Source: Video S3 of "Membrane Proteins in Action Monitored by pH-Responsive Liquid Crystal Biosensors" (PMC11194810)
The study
The authors place purple membrane patches, two-dimensional crystals of the light-driven proton pump bacteriorhodopsin in its native lipids, on a thin liquid-crystal film in buffer, and ask whether the film can report the pump's activity. No living cells are present.

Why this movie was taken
It is the pH 7.0 version of the experiment. The film is 5CB liquid crystal doped with 0.5 wt% of the acid PBA, held in a copper TEM grid on silane-coated glass. Buffer is 100-fold diluted PBS with 150 mM KCl; purple membranes are at 50 µg/mL, under full-power lamp light (about 2 mW/cm²). Imaging is transmission polarizing microscopy with crossed polarizers, single view, no fluorescent marker. Brightness and colour report liquid-crystal alignment: in calibration buffers the film is dark at pH 7.0 or above and bright at pH 6.9 or below. There are 21 frames; the text says 1 min intervals but the video legend says 3 frames per minute, so timing is uncertain. No scale is given.

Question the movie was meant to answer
Does the film's appearance change under light when purple membranes are present at pH 7.0, and if so where and how?

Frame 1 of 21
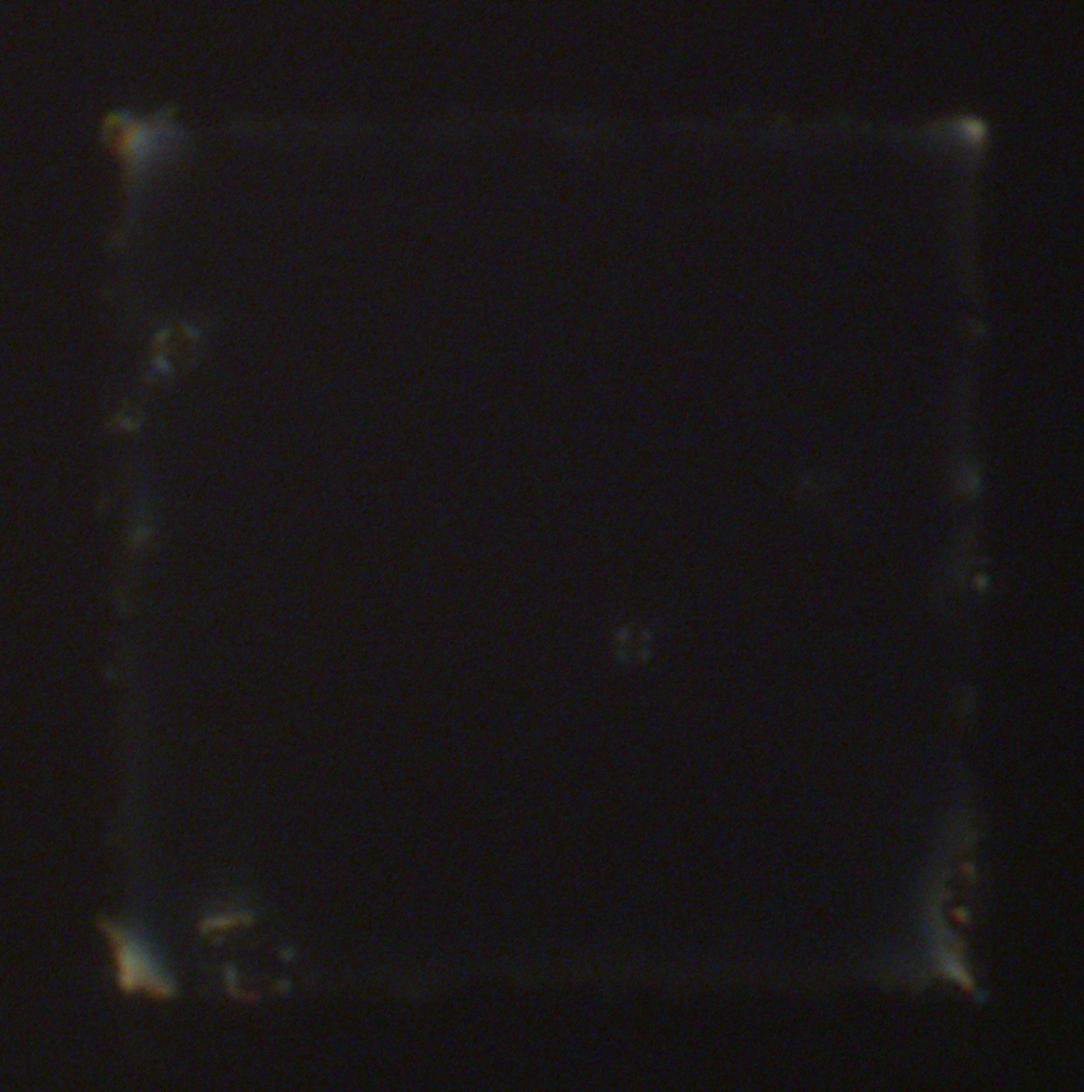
The film is at rest in its deprotonated state: almost the whole grid square is dark between crossed polarizers, so the 5CB molecules stand perpendicular to the glass and the buffer surface. PBA probably holds them there. At pH 7.0 enough of its carboxylic acid groups at the water interface should be ionized to act like a surfactant and anchor the mesogens upright. Protonating them would weaken that anchoring, let the 5CB tilt and brighten the film, and calibration puts this switch only about 0.1 pH unit away.

The proton source is bacteriorhodopsin. When its retinal absorbs light and isomerizes, the pump releases a proton on its extracellular face and takes one up on its cytoplasmic face. Open patches enclose no compartment, so any acidification is likely to be local and transient, depending on patch orientation, distance from the film and buffering. The experiment asks whether PBA can sense it.

Light already leaks through at the corners and faintly along the bars, where the copper and meniscus probably tilt the 5CB. A few small spots, including a four-lobed one in the interior, mark local director distortions, perhaps around droplets or adsorbed material; nothing identifies them as purple membrane. One frame cannot reveal pumping, so this serves as the baseline.

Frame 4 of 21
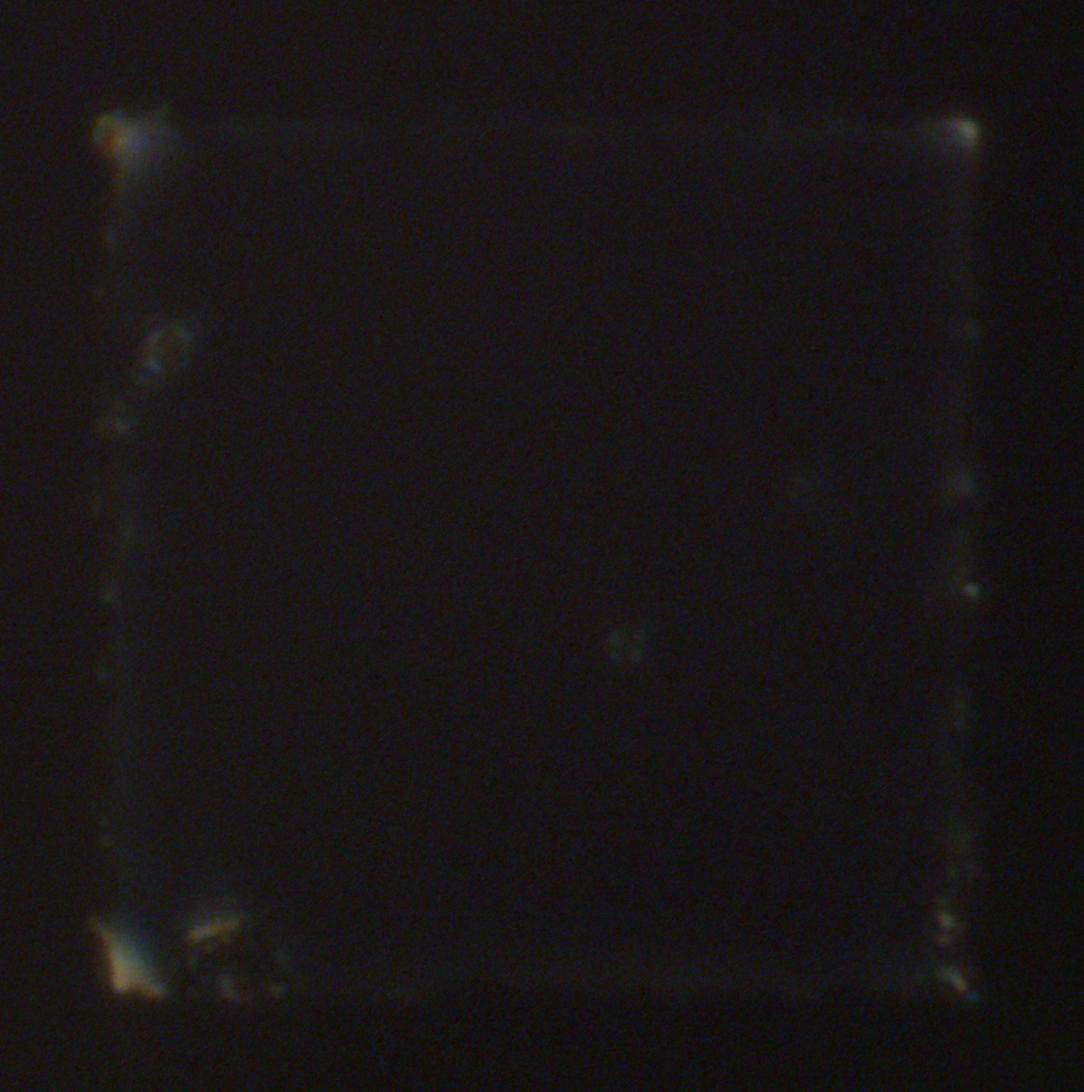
The film has not reported acidification so far. Its interior stays dark, so PBA at the interface is still ionized enough to keep the 5CB upright, and any protons released by bacteriorhodopsin have not pushed it across the switch. That does not show the pumps are idle. At about 2 mW/cm² photon capture, not the millisecond photocycle, probably limits each pump to roughly one turnover per second or less, and in open patches reuptake and buffer can cancel the release.

The one clear change runs the other way: at the grid corner nearest the four-lobed spot, the broad halo of tilted 5CB mostly collapses between frames 1 and 2 and then keeps fading until little is left at frame 4, leaving small bright distortions against the bar. The mesogens there have turned more upright. A fast, local loss with a slower tail, while the other corners persist, suggests a meniscus or pinned defect relaxing rather than a bulk pH shift; adsorbed membrane lipid strengthening upright anchoring is possible but unproven. The four-lobed spot looks slightly broader and softer, which defocus could explain.

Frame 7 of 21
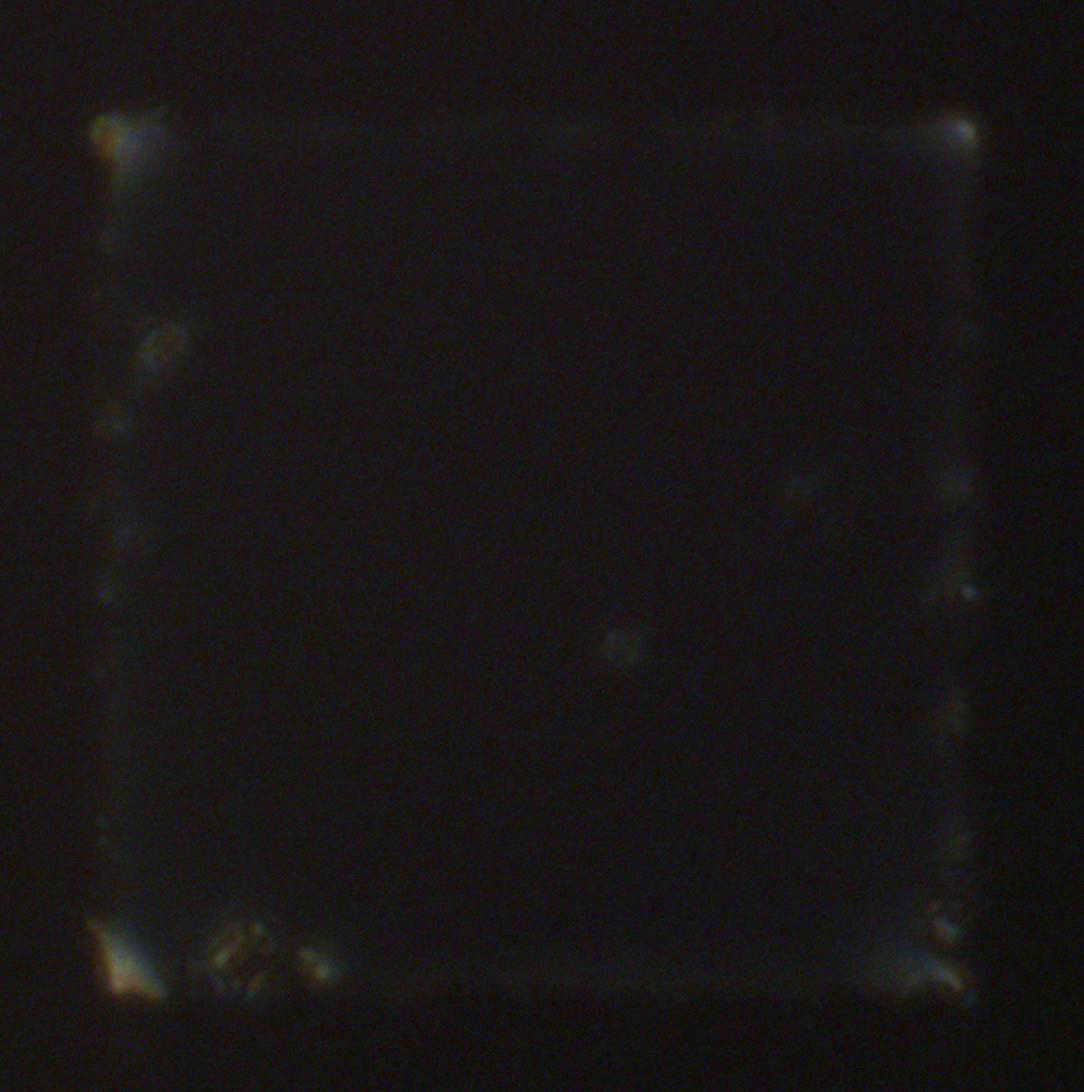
The film's interior still reports no acidification. PBA keeps the 5CB upright across the open square, and all reorganization is confined to the copper edges, where competing anchoring leaves the mesogens easiest to tip.

Beside one corner, the distorted patch on the bar rearranges between frames 4 and 5: its bright arc gives way to a striped, multi-domain texture, and a separate tilted spot appears next to it. Both persist through frame 7. The abrupt step followed by holding suggests a pinned defect or droplet reorganizing, or perhaps a membrane aggregate disturbing the interface, rather than steadily accumulating protons.

At the corner nearest the four-lobed spot, the halo that collapsed early returns at frame 7, spreading along the bar. The mesogens there have tilted again, so my one-way relaxation reading was too simple, and lasting reinforcement by lipid is less likely. Local protonation of PBA could favour this tilt, but so could a shifting meniscus, and so far only one frame shows it.

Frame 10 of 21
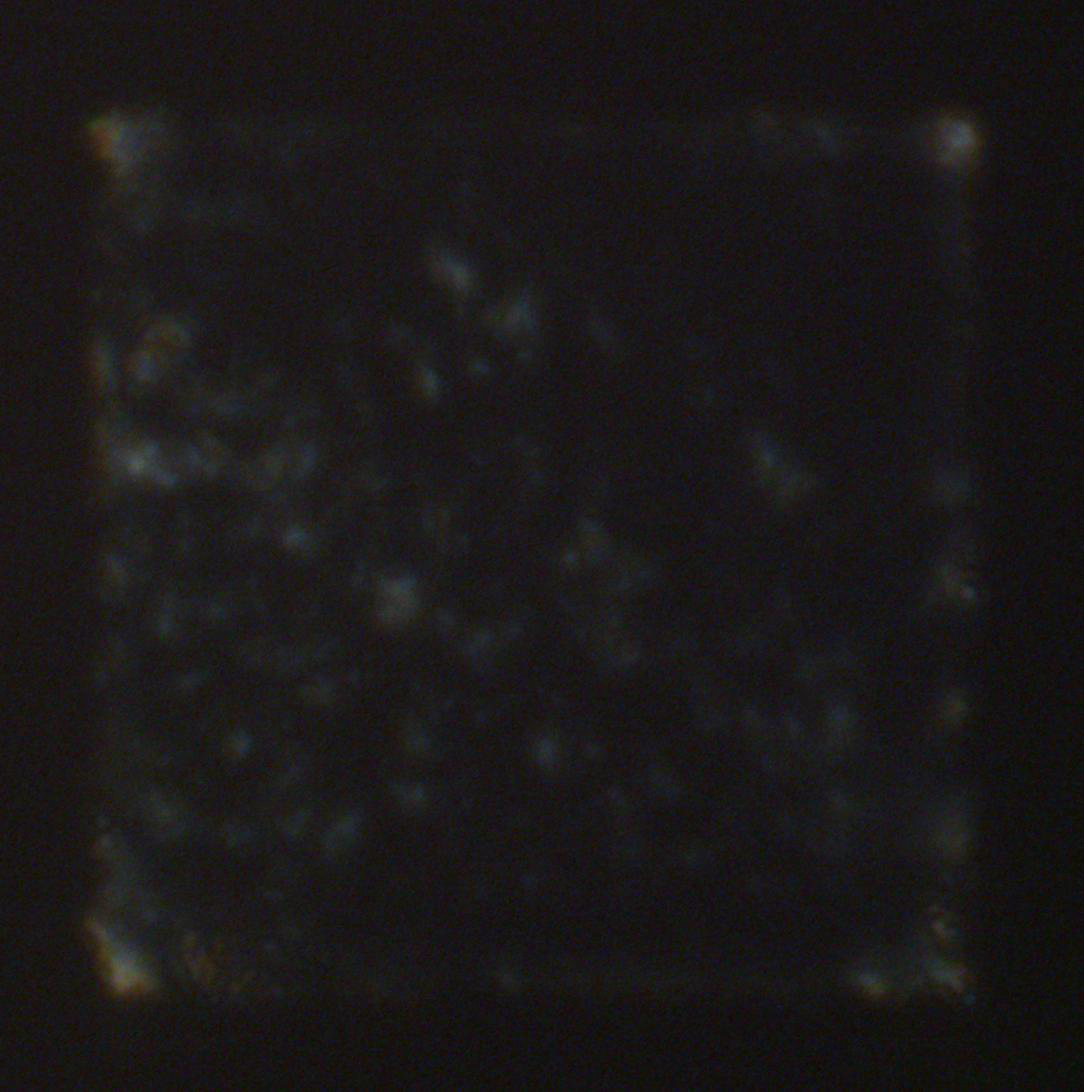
The film's interior has begun to lose its upright alignment, in many small places rather than all at once. It is still dark at frame 8; at frame 9 faint tilted patches appear, mainly toward the corner nearest the four-lobed spot. By frame 10 they pepper most of the square and are now strongest beside the opposite side bar, while the upper part near the first side and a strip along the bottom bar stay largely dark. Most arise in previously undisturbed film, and the strongest tilt has changed sides within one frame, so this is not simply tilt spreading inward from one corner.

Such scattered tilt fits local protonation of PBA beneath pumping purple membranes or clusters of them, with the delay reflecting buffering and a sharp anchoring threshold. A uniform bulk pH drop should tilt the film more evenly. Membranes settling onto the interface could also disrupt anchoring without pumping, and this movie alone cannot separate the two.

The striped edge patch fades and its neighbouring spot disappears, so those distortions were not permanent. The returned corner halo lasted through frame 9 before breaking up, making it more than a one-frame fluctuation.

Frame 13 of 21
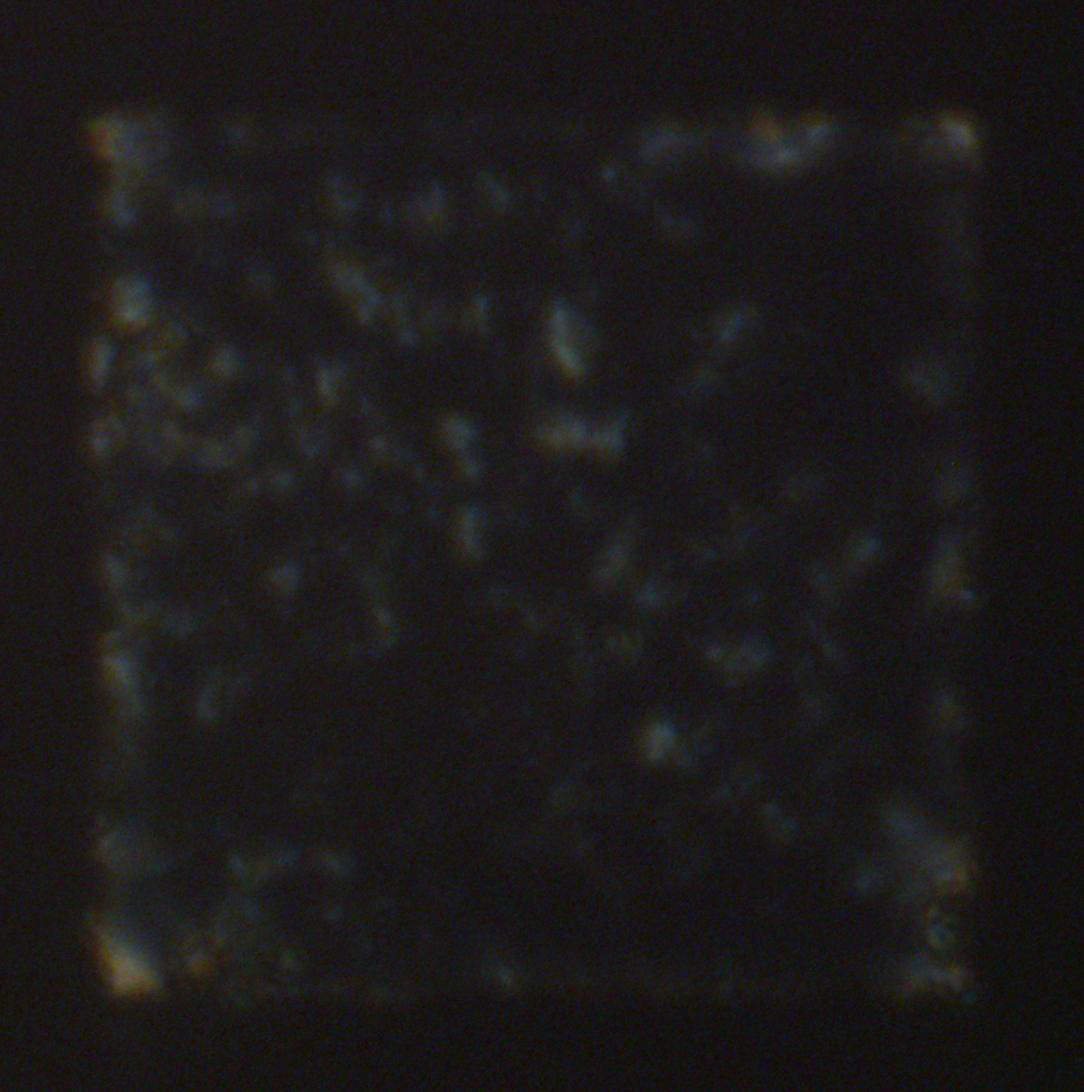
The film has stayed in a mixed state, but with more of it tilted: most of the PBA interface still holds 5CB upright, while small domains of tilted mesogens keep forming and disappearing and their total area grows by roughly 40%, most of that in the step to frame 13. By frame 13 many are larger and more distinct, and they now occupy much of the upper interior that was dark at frame 10, though its far corner stays dark. Meanwhile much of the lower centre has darkened again, so local loss of upright anchoring is reversible.

Few interior domains can be matched from frame to frame, though a cluster beside one bar persists and another on the top bar grows steadily. A 5CB film this thin probably realigns within seconds, so the shifting pattern likely follows changes at the interface itself. My picture of protons protonating PBA beneath membranes therefore needs patches that drift over the fluid surface, or local acidity that rises and dissipates. Drifting membranes that disturb anchoring without pumping, or interfacial flow, would look similar. Continued dark areas argue against bulk pH having crossed the switch.

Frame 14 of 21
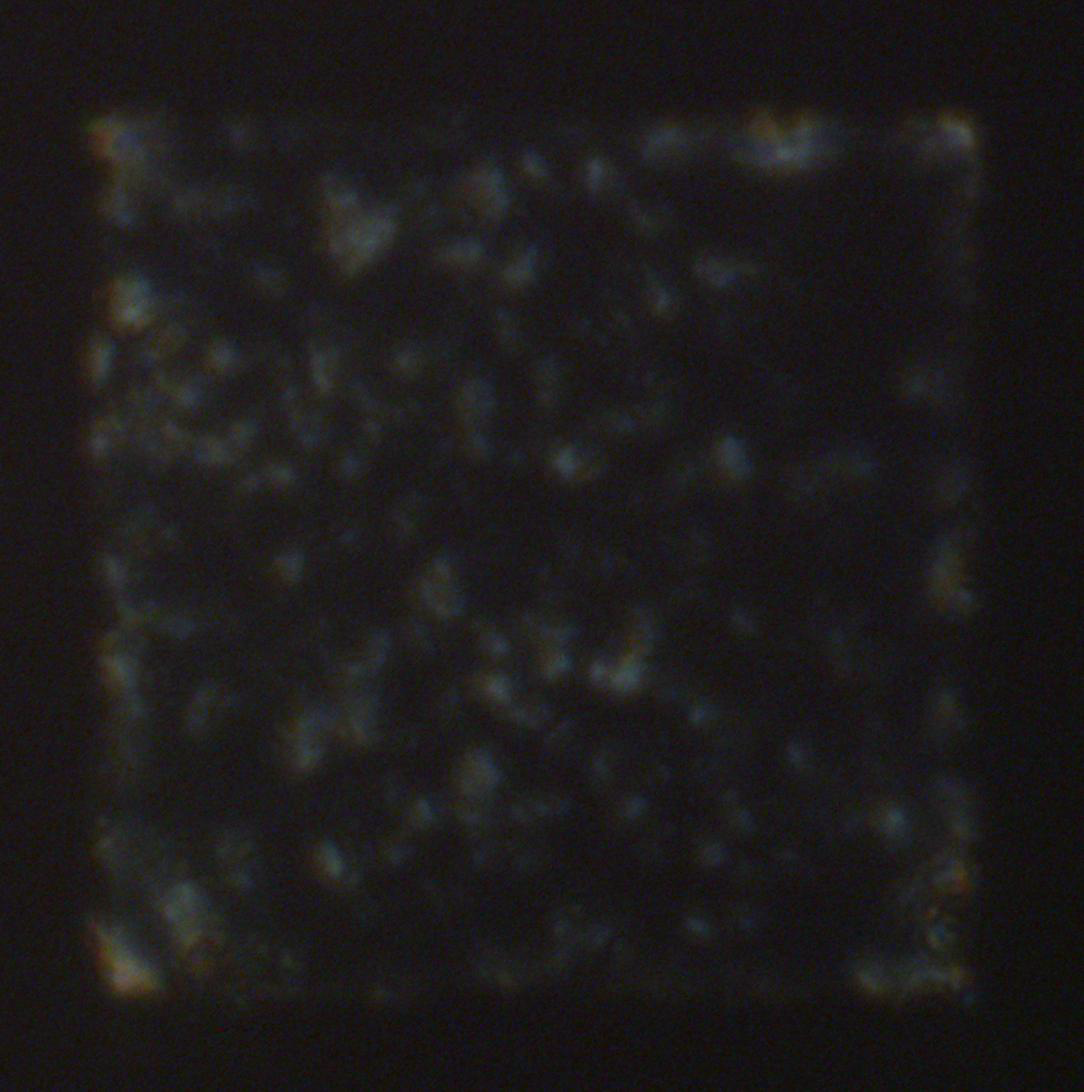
The film takes its largest step toward tilt since the onset: the area of tilted domains grows by about a quarter in one frame, mainly because the lower centre, where upright anchoring had recovered by frame 13, is tilted again in many spots. The domains also redistribute. The large elongated ones in the upper centre disappear or break up and a new cluster forms near the top bar, while the upper interior toward one corner stays dark. The interface therefore remains close to its anchoring threshold without crossing it everywhere.

Turnover is uneven. Domains beside one side bar, and several a little way inward, keep nearly the same place and shape, as do most patches on the bars, while the central ones can rarely be matched. That favours something carried along a fluid interface that is slowed or pinned near copper, probably membrane patches or aggregates, over acidity flickering in place. Fresh patches arriving from the buffer could explain the gain. They could be protonating PBA beneath them, but patches that merely disturb anchoring would give the same pattern.

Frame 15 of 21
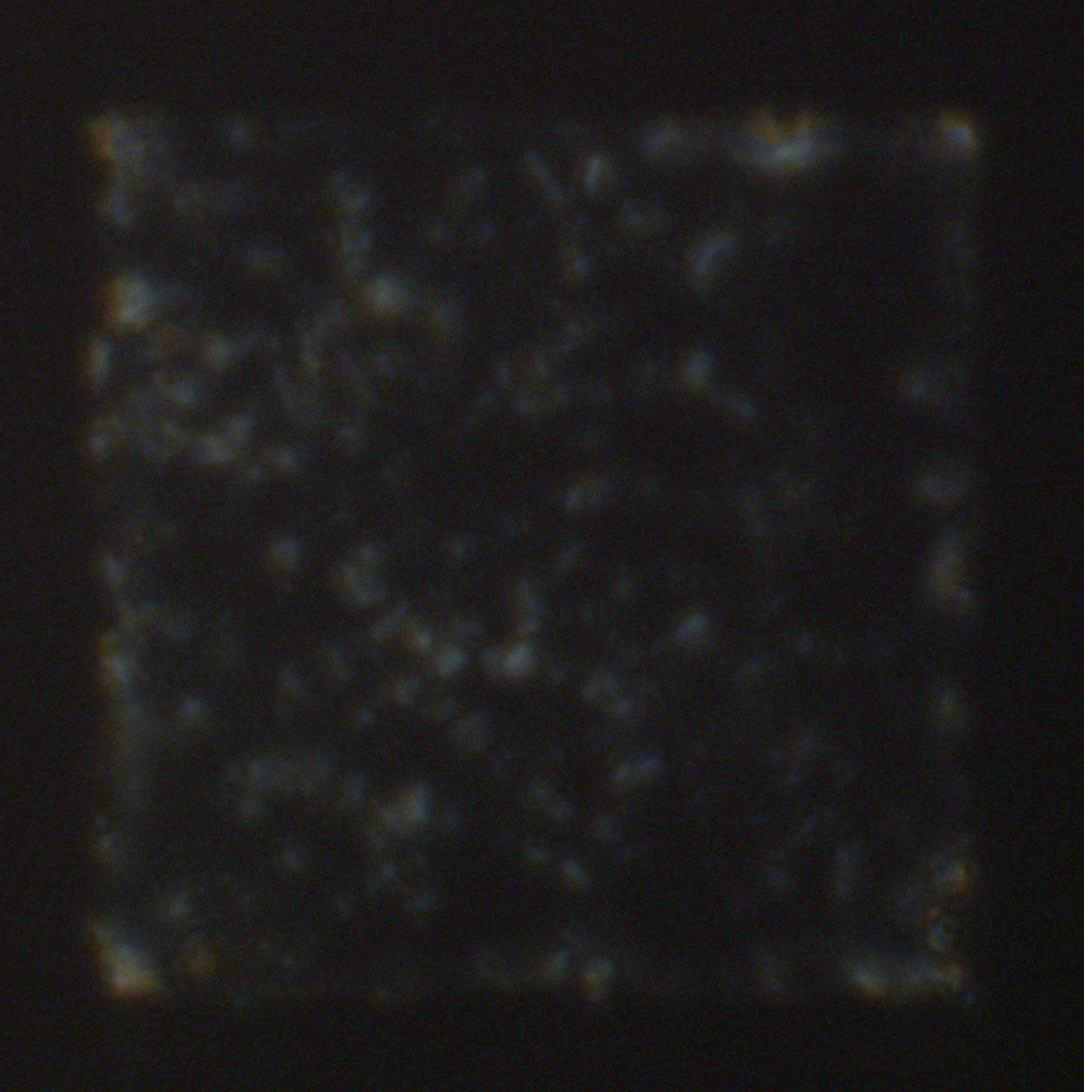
The tilted domains are being carried along the interface, and here the transport can be followed directly. An L-shaped domain and its neighbours in the lower centre shift toward the side bar that holds the stationary cluster, largely keeping their shapes. The L-shaped one travels about 13% of the opening, a rounder one ahead of it about 9%, and domains closer still about 8% while turning down along the bar; the cluster beside that bar moves by 1% or less. The spacing between them therefore shrinks by about a fifth as they slow. Higher up, one domain probably moves about a tenth of the opening toward the top bar. The pattern resembles a flow that runs into the bar and spreads along it. The film they leave largely recovers its upright anchoring.

This strengthens the drifting-source reading: free protons would diffuse away too fast to keep such outlines, so something must maintain the tilt as it moves, probably purple membrane patches or aggregates, which this flow would crowd near the bar. Flow of the 5CB itself, perhaps driven by lamp heating, could also carry distortions. Tilted area shows no clear net rise, and transport alone does not show that the pumps are protonating PBA.

